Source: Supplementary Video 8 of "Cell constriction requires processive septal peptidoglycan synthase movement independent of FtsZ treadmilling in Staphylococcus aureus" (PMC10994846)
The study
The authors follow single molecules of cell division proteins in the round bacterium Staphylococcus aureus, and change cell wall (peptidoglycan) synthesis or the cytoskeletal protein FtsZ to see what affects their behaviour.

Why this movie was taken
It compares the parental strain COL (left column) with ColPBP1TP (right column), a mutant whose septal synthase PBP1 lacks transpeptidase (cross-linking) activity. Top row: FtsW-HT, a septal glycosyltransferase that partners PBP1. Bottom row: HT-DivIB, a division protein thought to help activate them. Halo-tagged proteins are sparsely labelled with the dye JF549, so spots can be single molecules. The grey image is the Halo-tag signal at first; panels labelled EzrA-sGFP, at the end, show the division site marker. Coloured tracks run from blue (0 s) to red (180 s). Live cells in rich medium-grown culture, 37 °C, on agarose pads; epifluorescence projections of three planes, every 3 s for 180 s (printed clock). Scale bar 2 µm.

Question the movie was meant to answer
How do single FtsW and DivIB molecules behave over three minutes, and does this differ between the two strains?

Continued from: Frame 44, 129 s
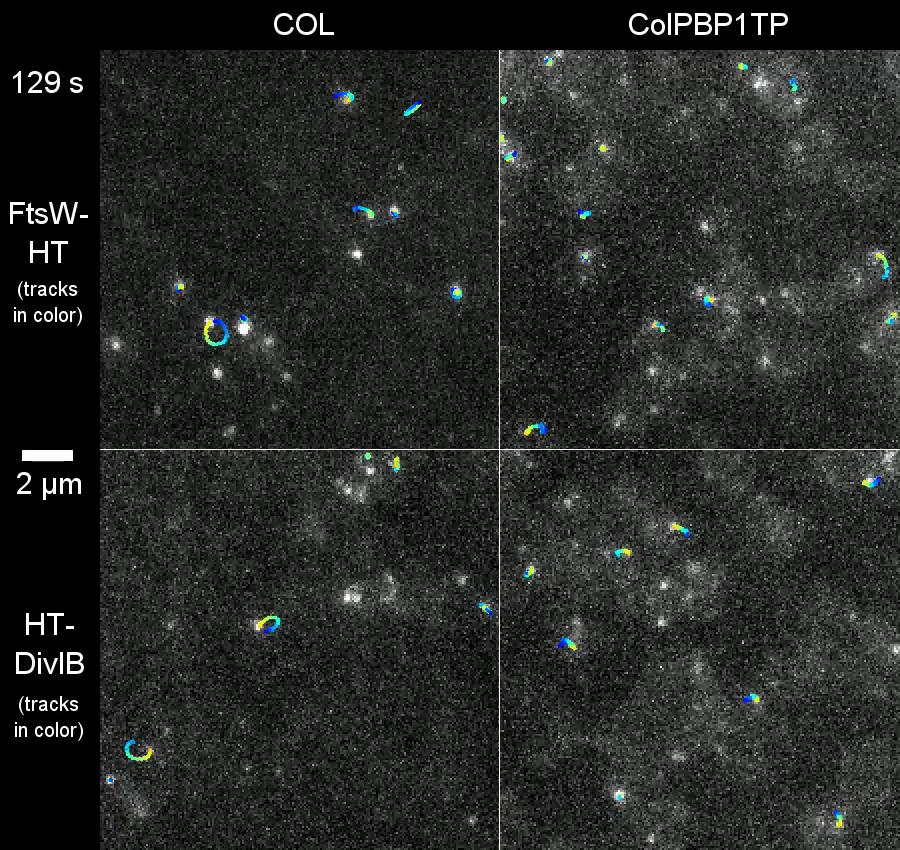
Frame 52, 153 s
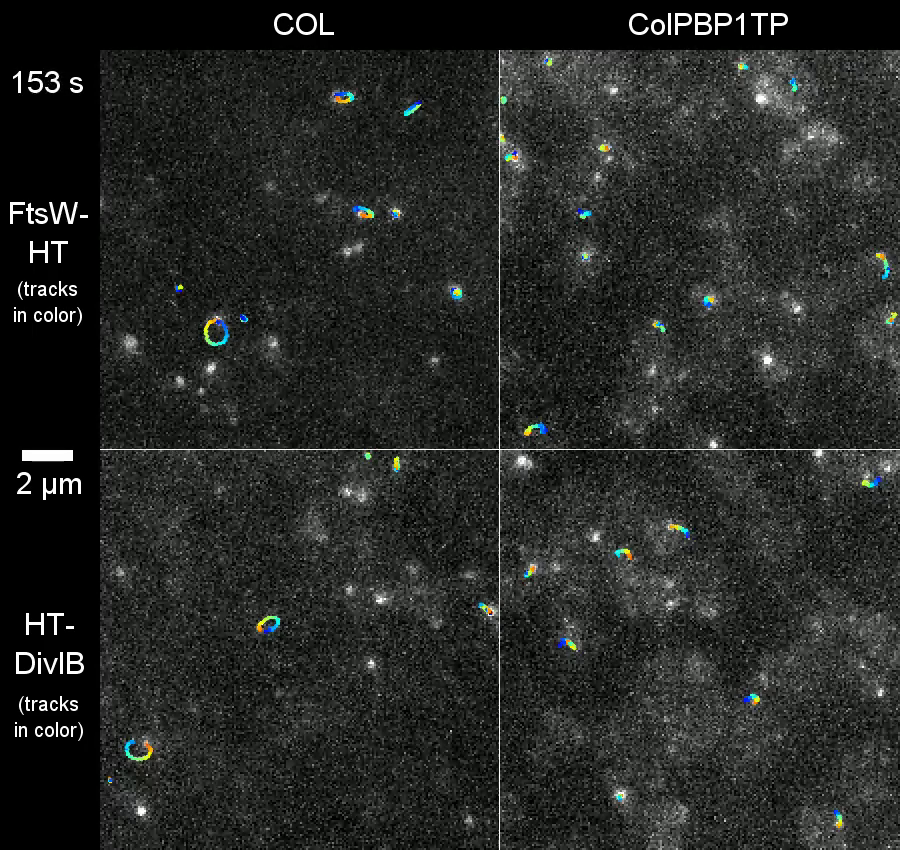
In COL, FtsW has completed a full lap of the septal ring in about 2.5 minutes, matching a circumference near 3 µm covered at roughly 20 nm/s. Two other FtsW molecules now reveal similar circuits: each travelled one way, turned, and has come back along a parallel path slightly offset from the first, drawing a flattened loop up to about 0.9 µm long. Both lingered at the far end before returning, as motion along the viewing axis, or a pause, would look. Motion around a tilted septum fits, so these turns are probably not true reversals. DivIB behaves alike: one path closes towards a ring about 1 µm across, and the molecule beside the mutant panel has come back about 0.4 µm to its starting point along its straight path.

Without PBP1 cross-linking, tracked molecules gain at most 0.1–0.2 µm, with one DivIB path bending further and no loop forming. One untracked FtsW spot there stays put from 138 s.

The brightest COL FtsW spot vanishes between 138 and 141 s. Such abrupt loss suits the last molecule there bleaching or releasing, although loss of focus remains possible.

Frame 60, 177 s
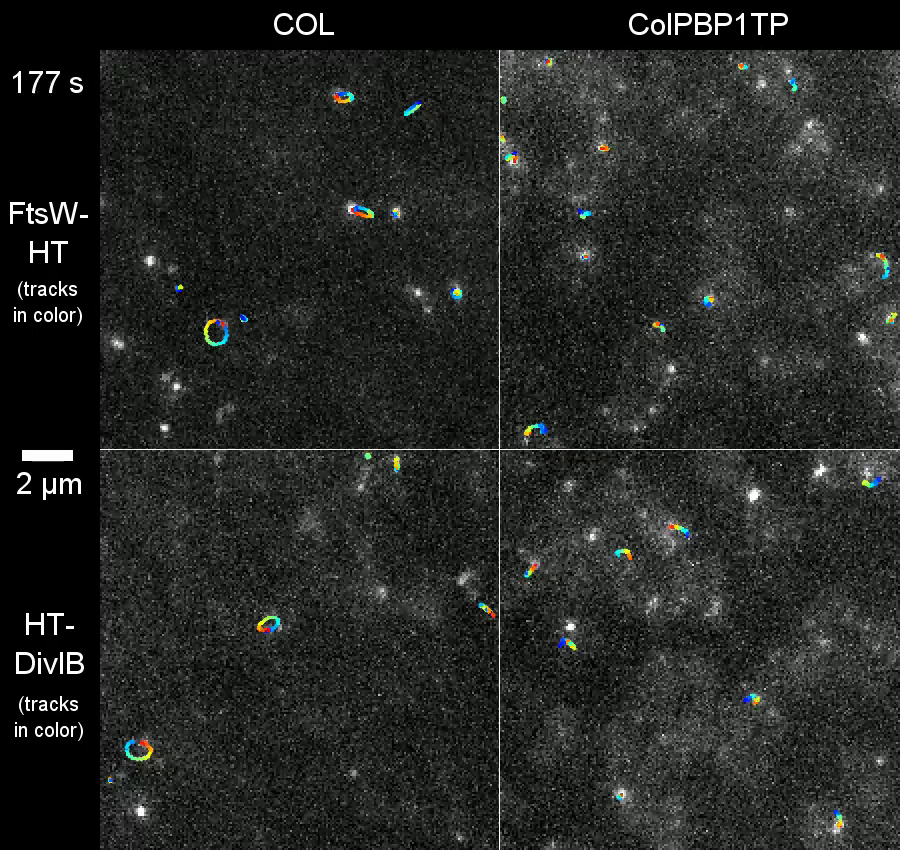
FtsW and DivIB in COL are completing circuits of the septum. The first FtsW molecule has passed its starting point and begun retracing its path, while another returns along its flattened loop to where it began, with a bright spot now at that end. This supports a tilted ring rather than reversal. One DivIB molecule has nearly closed a ring about 1 µm across in about two and a half minutes, averaging a little under 20 nm/s, and the flattened DivIB loop has come round to its start. DivIB thus roughly keeps pace with FtsW, as expected if both ride active synthase complexes.

In ColPBP1TP, tracks gain at most about 0.2 µm and none closes. Most DivIB there managed only about 7–11 nm/s in their best half-minutes, and the FtsW that earlier ran at nearly 20 nm/s has stayed stalled. PBP1 cross-linking therefore seems dispensable for movement but helpful for its speed or persistence, perhaps because poorly cross-linked glycan slows continued synthesis; few molecules limit that reading.

Binding outside the tracks continues: a mutant DivIB spot held from 156 to 174 s then dims, while another brightens beside a tracked molecule.

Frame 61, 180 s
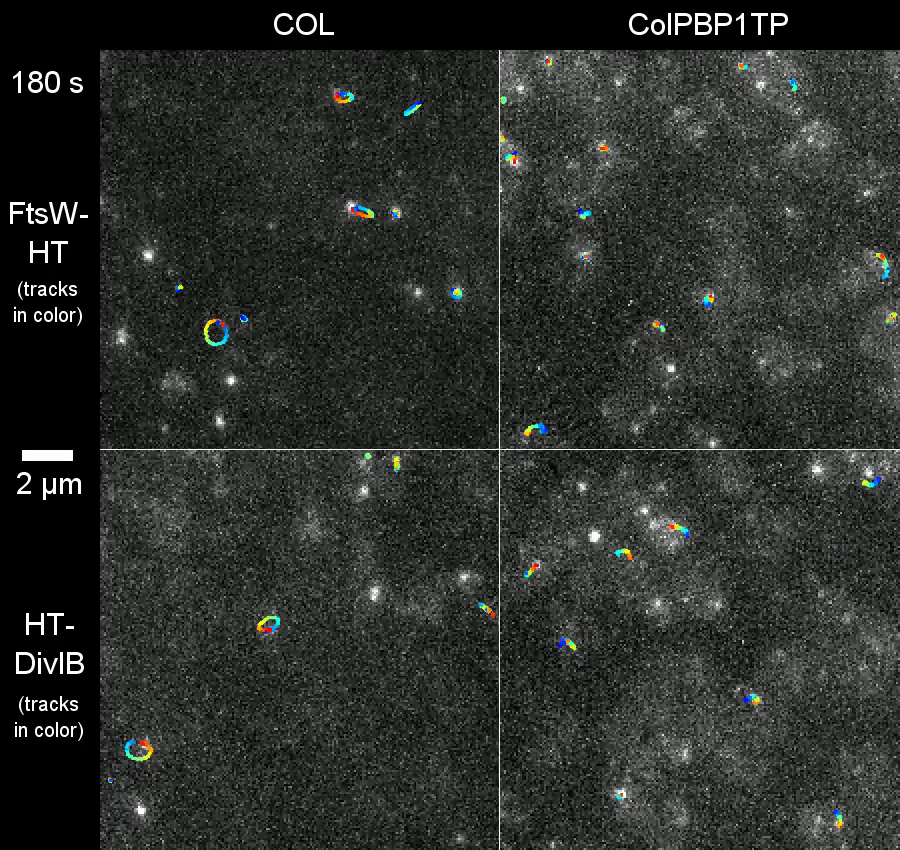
FtsW and DivIB end the recording in three states: some travel with the septal machinery, some are held in place, and others exchange within seconds. The runs themselves barely change in this last 3 s, as expected when about 20 nm/s gives only some 60 nm. Over three minutes, COL molecules complete or nearly close circuits, while none in ColPBP1TP does, even though one FtsW there briefly matched COL speed. PBP1 cross-linking thus seems to support sustained, usually faster travel rather than binding itself, though septal position and tilt still need EzrA to confirm them.

The exchanging pool is far faster. In the lower FtsW group in COL, one bright spot gives way to cell-sized haze and another fades, while two sharp spots appear nearby, one where faint haze lay at 177 s; release, diffusion and capture would explain this, as would refocusing. DivIB in ColPBP1TP behaves similarly: two bright spots vanish and a faint one sharpens, so rapid turnover does not require PBP1 cross-linking.

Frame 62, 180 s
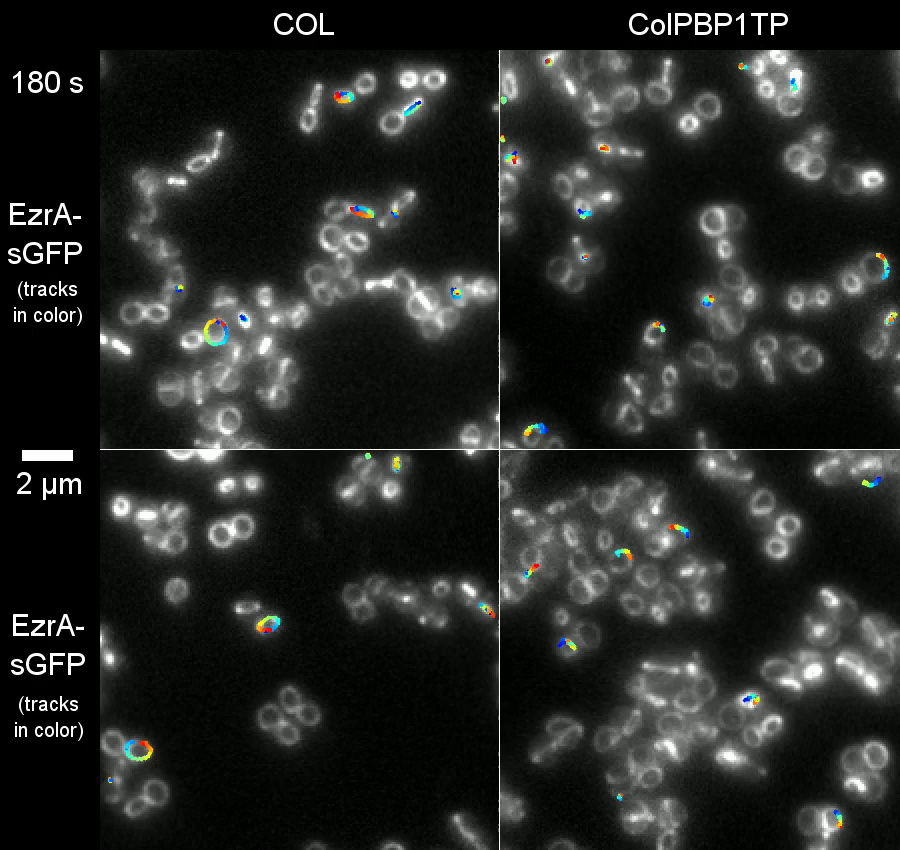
FtsW and DivIB have been moving at the division site: EzrA, shown now with no further time elapsed, places nearly all the tracks on septal rings or bars. In COL, the full FtsW lap follows an open EzrA ring about 0.9 µm across. The flattened FtsW loops and the smaller DivIB loop lie on narrow, tilted rings, and the straight FtsW run, out and back, lies along an edge-on septum, so their turns are probably circuits rather than reversals. Held molecules are also septal, so being at the septum does not guarantee travel.

ColPBP1TP still assembles EzrA rings and bars, so the division scaffold does not require PBP1 cross-linking. Several FtsW and DivIB paths there trace only an arc of an open ring, so edge-on septa, which I offered earlier, cannot explain all the short runs; slower or interrupted synthase movement is more likely. The mutant FtsW that turned back also lies on an open ring, where tilt cannot mimic a turn, so its reversal is probably real, unless a second molecule took over the track.

Much of the haze overlies EzrA-marked cells, consistent with mobile protein or autofluorescence.

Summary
*S. aureus* builds its septum inward from a ring organised by FtsZ and EzrA. FtsW polymerises glycan, PBP1 cross-links it, and DivIB probably helps activate them. Early on (0–18 s), FtsW and DivIB in both strains form long-held molecules, which barely move, and others that come and go within seconds. Directional travel becomes apparent in COL by 30 s. One FtsW there moves at about 20 nm/s, rounds three-quarters of a ring by 105 s, completes a lap of about 3 µm by 153 s and starts retracing it by 177 s; another goes out and back along an edge-on septum by about 110 s. DivIB in COL draws similar loops, nearly closed by 177 s. In ColPBP1TP, some FtsW and DivIB also advance, but trace only arcs by 180 s; one FtsW turns back, runs at nearly 20 nm/s from about 70 to 115 s, then stalls. EzrA, shown last, places nearly all tracks on septal rings or bars. Active glycan synthesis probably drives the travel. This movie does not test that, but in the study's companion recordings of strain JE2, loops persist with the FtsZ inhibitor PC190723, whereas wall-synthesis inhibitors shorten the tracks.

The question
The movie answers partly. In COL, FtsW and DivIB molecules bind the septum, and several travel around it at similar speed, while others stay held (90, 153 and 180 s). In ColPBP1TP both proteins still bind and move directionally, but no track closes. In their best half-minutes, the clearly travelling COL molecules reach about 14–23 nm/s, while most in ColPBP1TP, including DivIB, stay near or below 12 nm/s; a few FtsW there briefly reach 16–18 nm/s. Typical track spans are similar in the two strains, so the difference lies in speed and in completed circuits. Arcs on open EzrA rings show that septal tilt alone does not explain it. PBP1 cross-linking therefore appears dispensable for movement but helpful for its speed and persistence; PBP2 and PBP2A may supply other cross-links. Few tracks, bleaching and one field per condition prevent a firm comparison, and shared motion does not prove shared complexes.

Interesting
First, FtsW in COL covers about 3 µm without visible release, far beyond the short glycan strands reported for *S. aureus*. The complex may start successive strands, or hydrolases may trim long ones; loss of the glucosaminidase SagB lengthens chains (PMC8041196). The run is clear; its meaning is a guess. Tracking in glucosaminidase mutants, alongside strand-length measurements, would test it.

Second, synthases can switch state. One FtsW in COL stays nearly still until about 40 s, then travels; one in ColPBP1TP reverses on an open ring, runs fast and stalls. Such molecules may wait for partners or lipid II, or change template strand. I am moderately sure of the switches, though motion along the viewing axis or a second molecule could mislead. Two-colour tracking with PBP1, or lipid II depletion, would test it.

Third, ColPBP1TP shows more cell-sized haze for both FtsW and DivIB, and it fades little while the spots bleach. That favours autofluorescence or larger cells, though unbound protein may contribute. Unlabelled controls and millisecond tracking would resolve it.

